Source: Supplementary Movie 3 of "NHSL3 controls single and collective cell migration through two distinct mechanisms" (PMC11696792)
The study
The authors deplete or knock out NHSL3, a member of the Nance-Horan Syndrome protein family, in cultured untransformed human breast epithelial cells, film the cells moving singly or as a monolayer, and test what NHSL3 does in migration.

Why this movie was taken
It tests NHSL3 depletion by siRNA in a second cell line, hTERT-HME1 (immortalised human mammary epithelial cells), after work in MCF10A cells. Left panel (siCTRL): cells given control siRNA. Right panel (siNHSL3): cells given a pool of siRNAs against NHSL3. Cells are sparse, on fibronectin-coated dishes, and appear in greyscale transmitted light with no fluorescent marker described. The blue lines are the tracks of individual cells, followed by hand. Images were taken every 10 min with a 10x objective; the printed clock (h:min) runs from 00:00 to 07:20. Scale bar 20 µm.

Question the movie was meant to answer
Does depleting NHSL3 change how single hTERT-HME1 cells move, in the shape of their paths or in their speed, compared with control cells?

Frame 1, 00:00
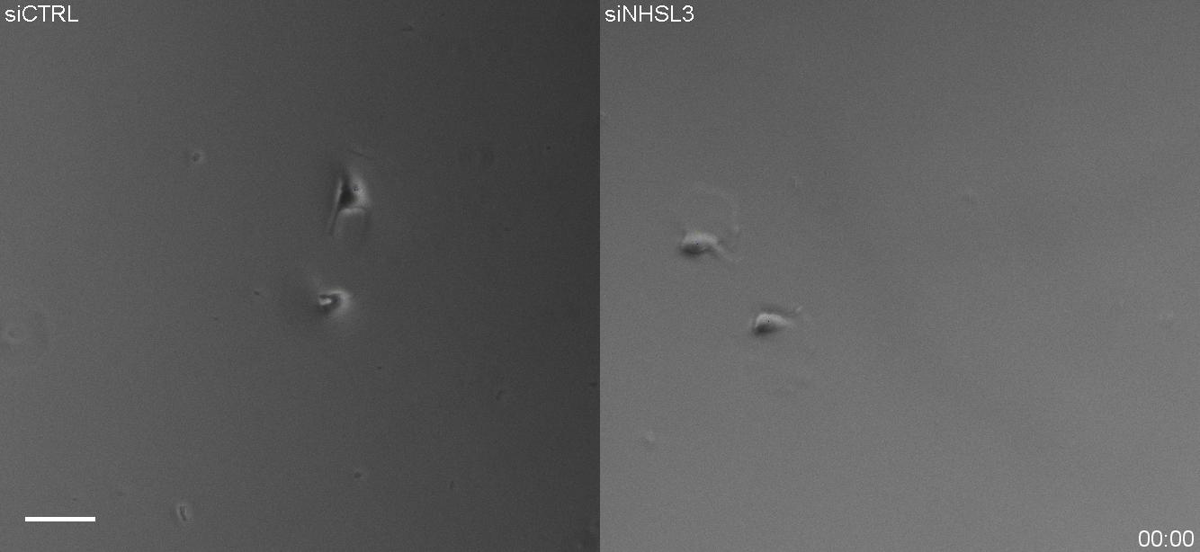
These are single human mammary epithelial cells crawling on fibronectin, with no monolayer around them to constrain their direction. In migrating cells generally, Rac activates the WAVE complex and WAVE switches on Arp2/3, so branched actin pushes out a flat lamellipodium. Integrins grip the fibronectin while myosin contracts and retracts the rear. How long one front stays dominant sets how straight the path is, and the cycle of protrusion, adhesion and retraction sets the speed. NHSL3's relatives act on this pathway in opposite directions: depleting NHSL1 makes MCF10A cells more persistent (PMC10272187), while losing NHS makes MCF10A and hTERT-HME1 cells less persistent without a clear speed change (PMC13578402). NHSL3 loss could therefore straighten or randomise paths, and the tracks will show shape and speed separately.

At the start, two separate cells in each condition are attached and at least partly spread. The upper control cell has a thick body with thin, straight-edged extensions, one drawn into a narrow process, which suggests adhesion under tension. The lower control cell is more compact, with little visible lamella. Among the depleted cells, the upper one has a faint, broad arc beyond its body, probably a thin lamella, and the lower one has fainter patches of thin edge beyond its flank, so siNHSL3 cells can apparently still spread. Both also have a short process at one side. No tracks exist yet, so neither front nor rear can be assigned, and neither speed nor persistence can be judged.

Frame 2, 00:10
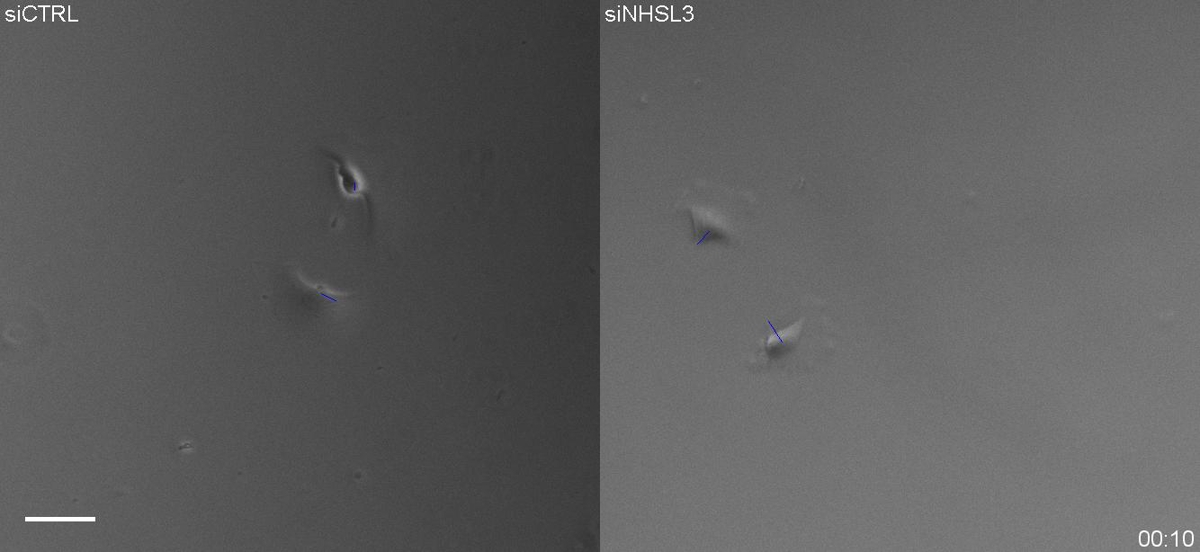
All four cells remodel their fronts within ten minutes, and three clearly move their bodies, so adhesion and protrusion are turning over quickly in both conditions. The upper depleted cell shifts about 5 µm by the scale bar, toward the side where the faint arc lay. That supports reading the arc as a leading lamella, probably pushed by branched actin, with the body pulled up behind it. The lower depleted cell moves about 7 µm, away from its neighbour, and faint thin margins now lie beyond its tapered body.

In the control, the lower cell flattens from a compact body into a shallow crescent and advances 4–5 µm, consistent with a lamella opening. The upper cell barely moves: its body becomes more compact while thin processes stay drawn out at opposite ends, probably contraction against remaining adhesions.

NHSL3-depleted cells can therefore still protrude and translocate. One step per cell gives no path shape, and cell-to-cell variation could explain these speed differences.

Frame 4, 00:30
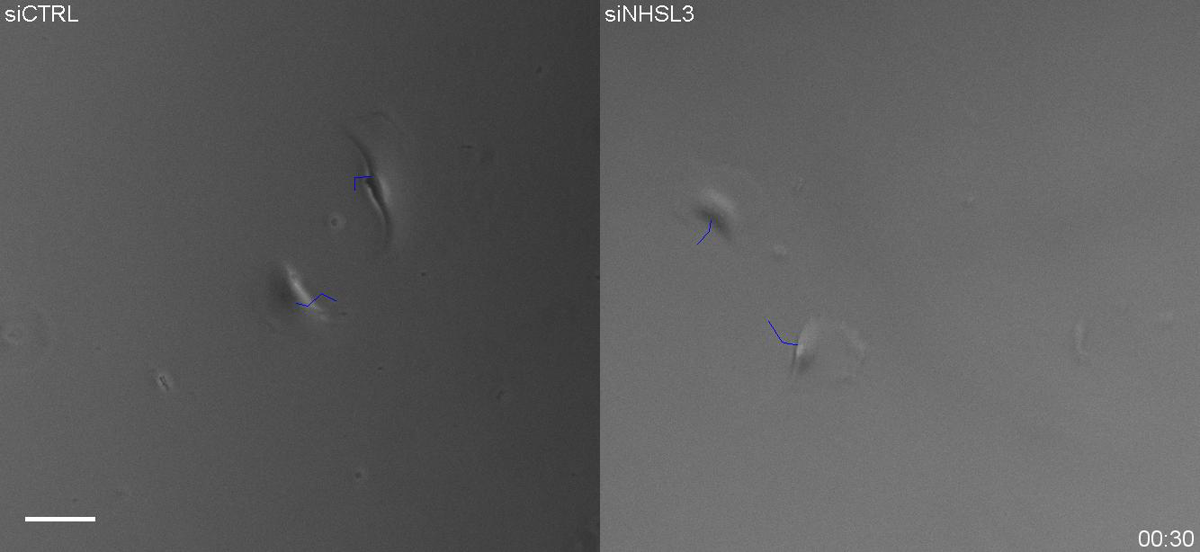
Cells in both conditions are now polarising into the crescent shape of a lamellipodium-driven crawler. The upper control cell changes most: its compact body flattens and stretches between its two thin processes, and a faint, broad margin appears along its convex side. Those processes were probably adherent ends that stayed anchored while a branched-actin lamella opened between them. The body then turns sharply and shifts about 5 µm toward the new margin, nearly all of it in the last ten minutes. The lower control cell keeps heading the same general way with small zigzags, covering about 9 µm, its body now lying across the direction of travel.

The lower depleted cell, which had thin margins on more than one side, now has one large fan reaching about 17 µm ahead, and its path bends toward it. One protrusion has apparently won, so polarisation remains possible under siNHSL3. The upper depleted cell curves gently, gaining 3–4 µm. Three steps per cell cannot yet separate persistence or speed between conditions.

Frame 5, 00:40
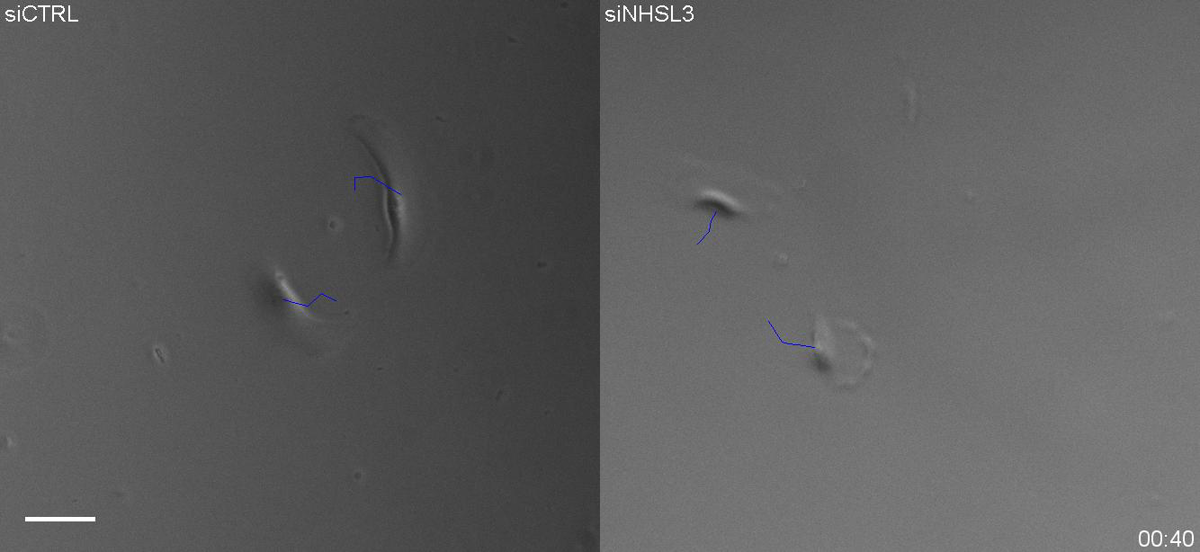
The fronts chosen half an hour in are now being used: all four bodies follow their existing lamellae, and none reverses. The upper control cell speeds up most, moving about 10 µm in ten minutes against roughly 5 µm before. Its body draws out into a long, narrow crescent behind the broad margin, and both tapered ends come forward with it. Those ends are therefore no longer fixed anchors; their adhesions are probably sliding or releasing as the front pulls.

The lower control cell advances 3–4 µm. A faint thin sheet with a rounded rim spreads beneath its lower end, on the same convex flank as the rest of its lamella, while the concave rear shows no sheet. It is probably the lower part of one wide front, out of line with the present path, so it could turn the cell if it gains traction.

In the lower depleted cell, the body gains about 5 µm while the fan's edge gains nearer 3 µm, so the body is catching up. The fan's rim looks thicker and uneven, possibly from ruffling. The upper depleted cell becomes a compact arc across its path, moving 2–3 µm. Spread within each condition still outweighs any siNHSL3 effect.

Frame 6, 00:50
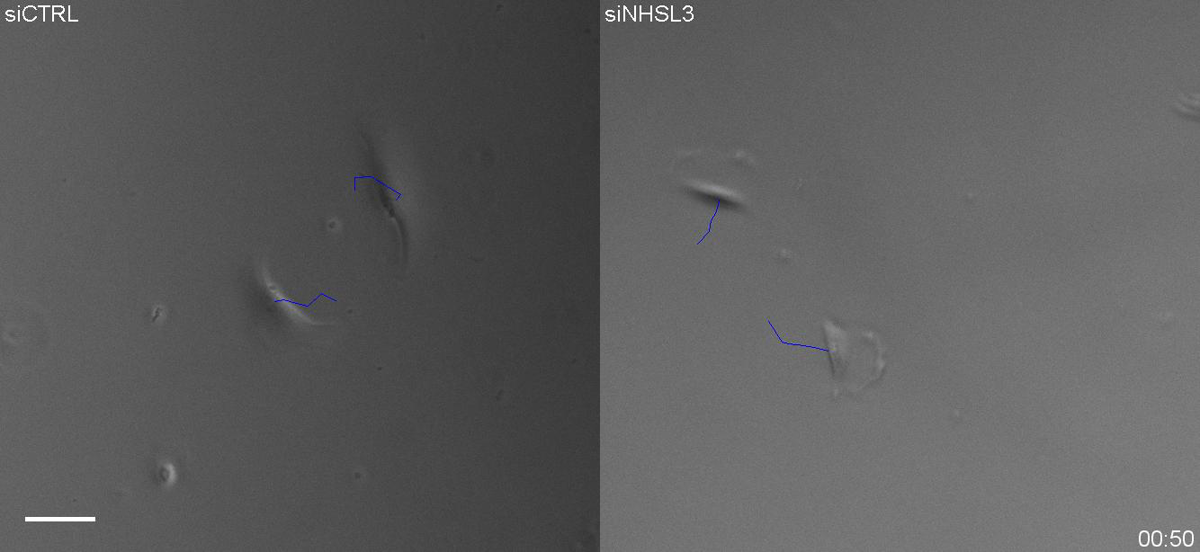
Both control cells slow to 2–3 µm this interval, while both depleted cells advance about 4 µm with fronts still ahead of them. In the upper control cell, the surge ends and the track point slips slightly backward and sideways, although the broad margin stays on the same side. One tapered end swings forward about 4 µm as the long body straightens. This is probably a pause while tension and adhesions redistribute; a change of front cannot yet be excluded, and its weaker contrast may partly reflect focus.

The lower control cell lengthens across its path into a wider crescent, spreading more than translocating. The thin sheet beneath its lower end is fainter but still lies on the convex, leading flank, which fits a weakly protruding stretch of its own front.

The upper depleted cell's body flattens into a bar behind a ruffled edge about 11 µm ahead. In the lower one, body and uneven fan rim advance almost together, so protrusion and body traction are coupled. One interval cannot attribute this speed difference to NHSL3.

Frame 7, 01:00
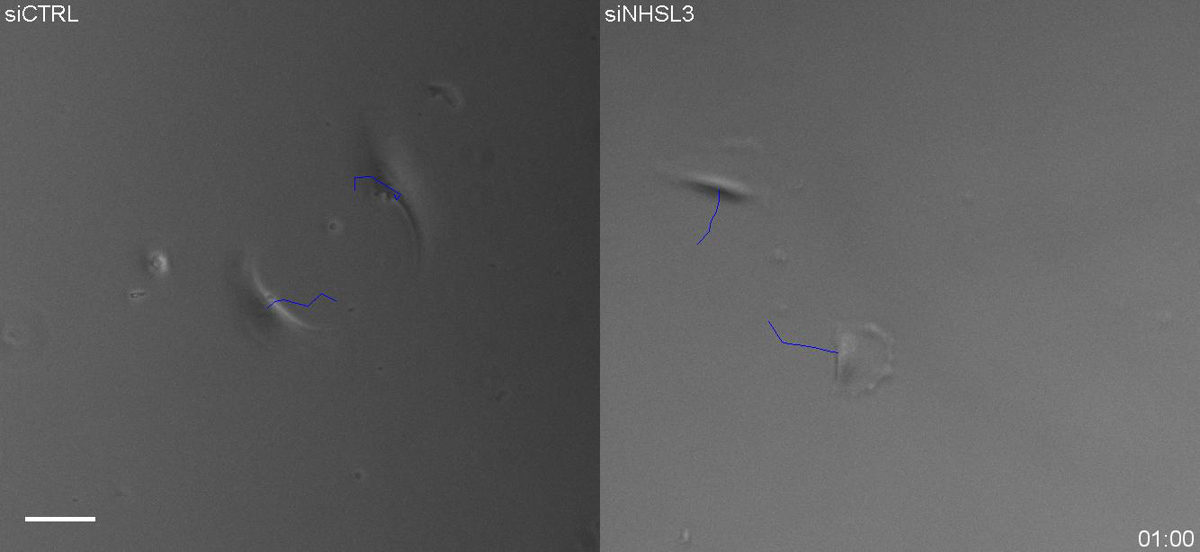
The control cells are rearranging their tips more than their positions. In the upper one the track point doubles back on itself for almost no net gain. The broad margin stays on the same side, and the lagging lower tip sweeps forward about 4 µm, turning the straightened body into a smooth arc. That fits a pause, probably with tip adhesions releasing under tension.

The lower control cell advances about 3 µm and its path starts to bend toward its lower flank, where the thin sheet persists. Its crescent widens as both tips come forward, and its rear is clean and concave. The sheet therefore looks like part of a wide front that is beginning to steer the body.

Both depleted cells also gain about 3 µm along nearly unchanged headings. The upper one's body lengthens sideways from roughly 19 to 26 µm behind a still-advancing, fainter edge. The lower one becomes half-moon shaped, its straight rear closing on the scalloped rim as the body flattens into the fan. The previous interval's speed gap has mostly gone for the lower control cell, so no consistent siNHSL3 effect has emerged.

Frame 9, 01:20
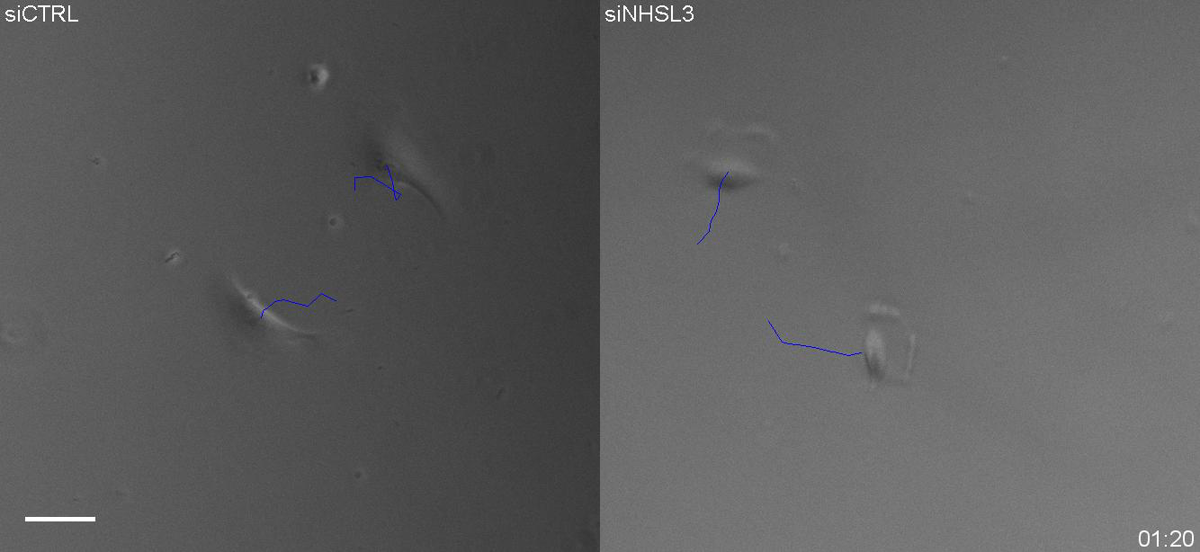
Both control cells are now turning while both depleted cells keep their headings. The upper control cell leaves its pause, covering about 9 µm in a new direction, roughly along its own length toward its upper end. A faint thin edge lies beyond that end, while the lower tip swings forward roughly 12 µm and trails. The cell is therefore no longer moving mainly toward its broad convex flank: the upper end is becoming the front and the lower end the rear, probably because protrusion is uneven along the lamella. The lower control cell moves only 3–4 µm and bends too, toward the thin sheet on its lower flank: one tip sweeps forward while the other barely shifts, as if pivoting on a stronger adhesion.

In the depleted cells, body and leading edge still advance together. The lower cell's body and rim each gain about 7 µm as its flattened body gathers into a ridge across the path. The upper cell advances 5–6 µm, its stretched body becoming compact, probably by lateral contraction as one end retracts. Speeds overlap, but this first hint of straighter paths under siNHSL3 rests on two cells per condition.

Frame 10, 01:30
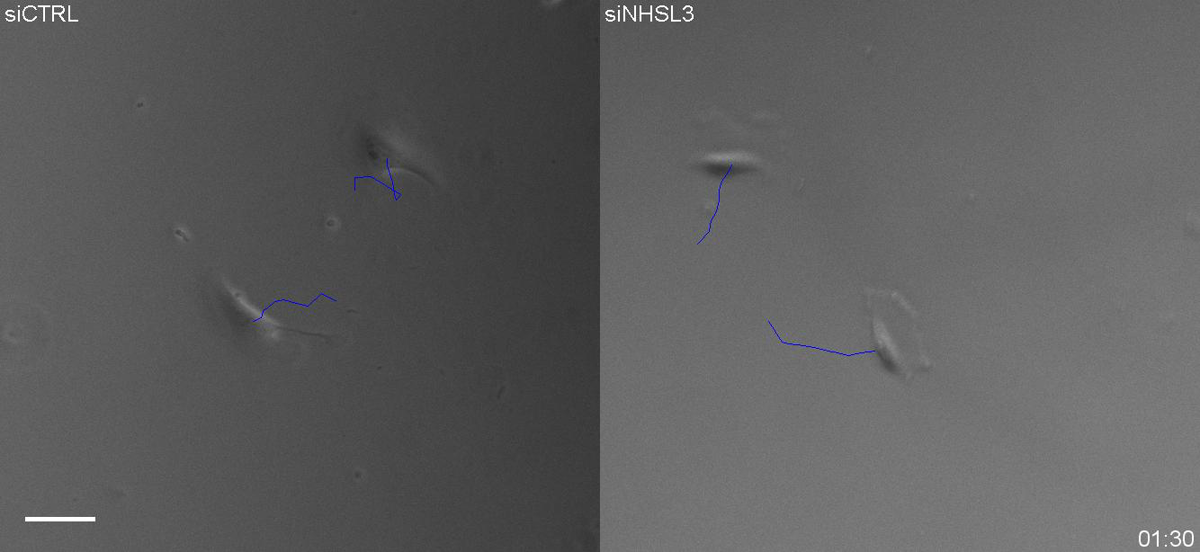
The lower control cell has kept one anchor while its body moves on, which supports the pivot reading. The tip that barely shifted last interval stays nearly in place, but the tissue between it and the body has thinned into a fine process about 15 µm long. This is probably a retraction tail, held by integrin adhesions that have not yet released. The body still gains 2–3 µm toward its lamella, so the tether slows or steers it without stopping it.

The upper control cell releases instead: its lagging tip moves forward another 9–10 µm while the tracked body gains only about 2 µm, and the cell shortens from the rear. This fits a lower end that has become the tail of a cell now led by its upper end.

Both depleted cells flatten into narrow bars across their paths and advance 2–3 µm (upper) and about 4 µm (lower). The lower cell's bar and scalloped rim tilt together, so its front can be rotated, although its path has hardly bent so far. The hint of straighter siNHSL3 paths persists, but remains weak with two cells per condition.

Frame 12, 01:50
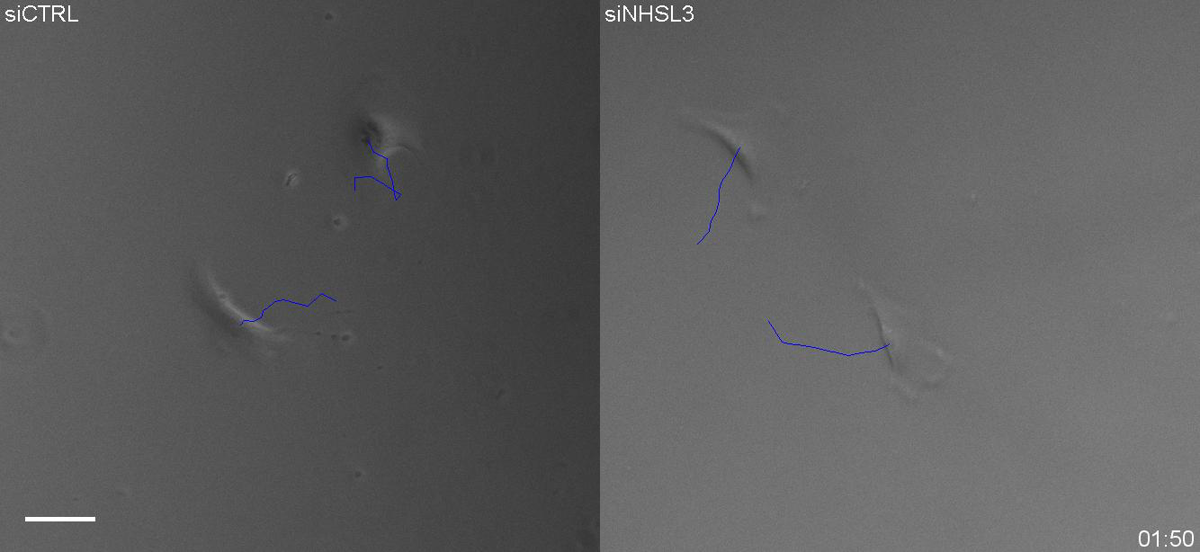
The lower control cell has shed its anchor. Its tail first stretches to roughly 23 µm as the body pulls away, then is reduced to faint beads left behind on the fibronectin. That is consistent with the tail breaking or tearing while some adhesions still held, as retraction fibres do in other migrating cells. The body gains only 3–4 µm in 20 minutes but smooths into a longer crescent. The upper control cell advances about 7 µm and veers further, with a thin curved edge now ahead of it at its upper end, while its lagging tip retracts about 11 µm, probably by myosin contraction.

Both depleted cells now rotate. The upper one's body swings from a bar into an oblique crescent as one end sweeps forward, yet its track hardly bends over about 5 µm. The lower one moves only about 4 µm, but its fan extends obliquely to one side while the opposite end narrows into a tail. Its protrusion is now out of line with its path, so the next steps will test whether the body follows. siNHSL3 cells can evidently steer their fronts, although so far their paths have hardly bent.

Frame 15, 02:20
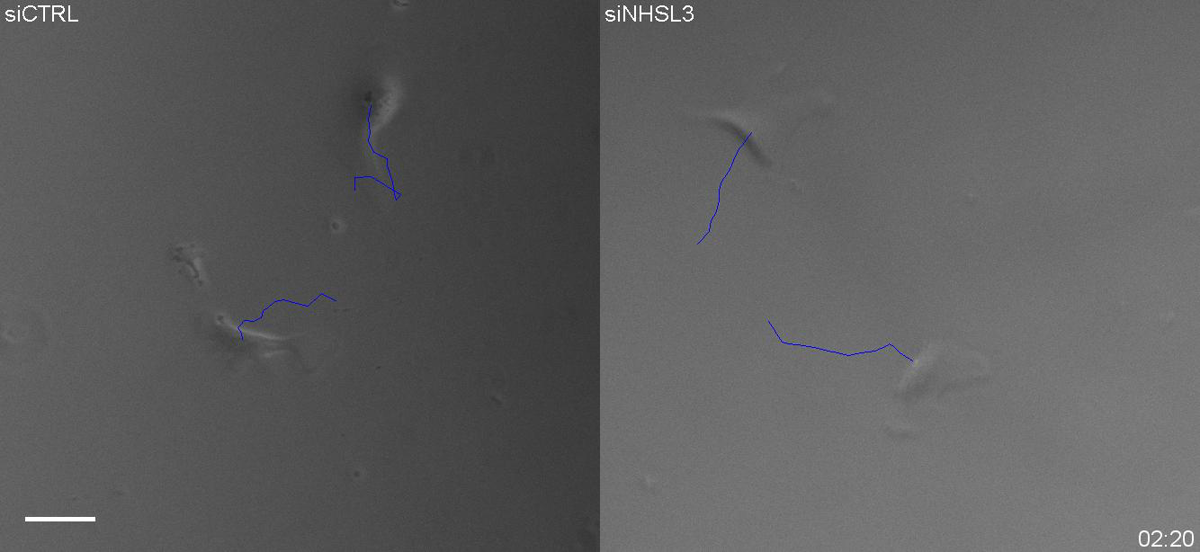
The lower depleted cell answers the steering question: its body follows the oblique fan. Its tail retracts about 13 µm in the first ten minutes while the body barely moves. The body then gains 3–4 µm per interval along a clearly bent path, probably because rear release freed it to follow the new front. A second, separate stretch of thin edge lies off its other flank, so its front is split in two. The upper depleted cell keeps its heading over about 5 µm, its thin leading edge spreading well ahead.

In the control, the lower cell's long crescent divides. One end stays in place while the middle thins until no bridge is visible, and a small protrusion opens near the other end. The body turns sharply that way, gaining only about 4 µm. Competing fronts probably pulled it apart, though a thin tether may remain. The upper control cell draws in its side process, elongates along its path and travels about 10 µm fairly straight.

Single stretches bend or run straight in both conditions, but over whole tracks net displacement is above 90% of path length in both depleted cells, against about 45% and 80% in the controls. The hint of straighter siNHSL3 paths therefore stands, from two cells each.

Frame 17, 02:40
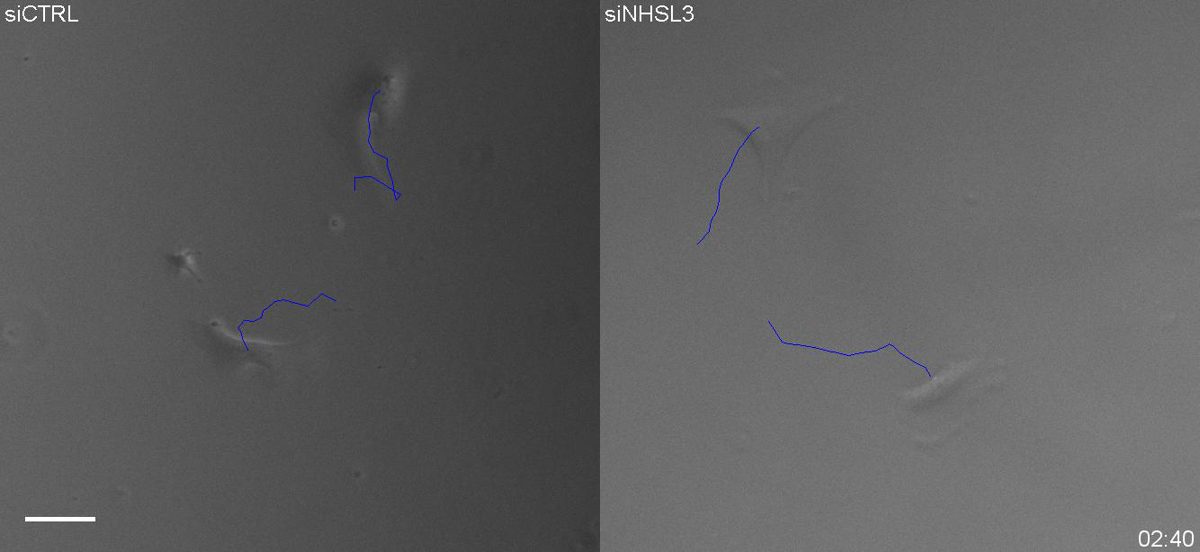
The depleted cells now differ in pace: the lower is still steering, while the upper spreads more than it travels. The lower body gathers into an oblique bar and advances about 4, then 3 µm, turning more sharply in the second step toward the stretch of thin edge off its flank. That edge itself advances several micrometres and becomes the main front ahead of the body, while the former fan shrinks at the bar's end. The contest between two protrusions is thus being settled, probably by better traction under one of them. The upper cell gains only 2–3 µm as its dark body flattens into a broad triangle with a tail pointing rearward and one side tip draws in, although focus may add to the loss of contrast.

In the control, the lower body stretches back into a crescent and moves 3–4 µm toward its new protrusion. The separated piece changes from elongated to fan-like to compact and spiky, so it still remodels actin, and one thin process points toward the body, possibly a tether remnant. The upper cell advances about 5 µm, bending slightly.

Speeds still overlap between conditions, while both depleted paths remain the straighter ones.

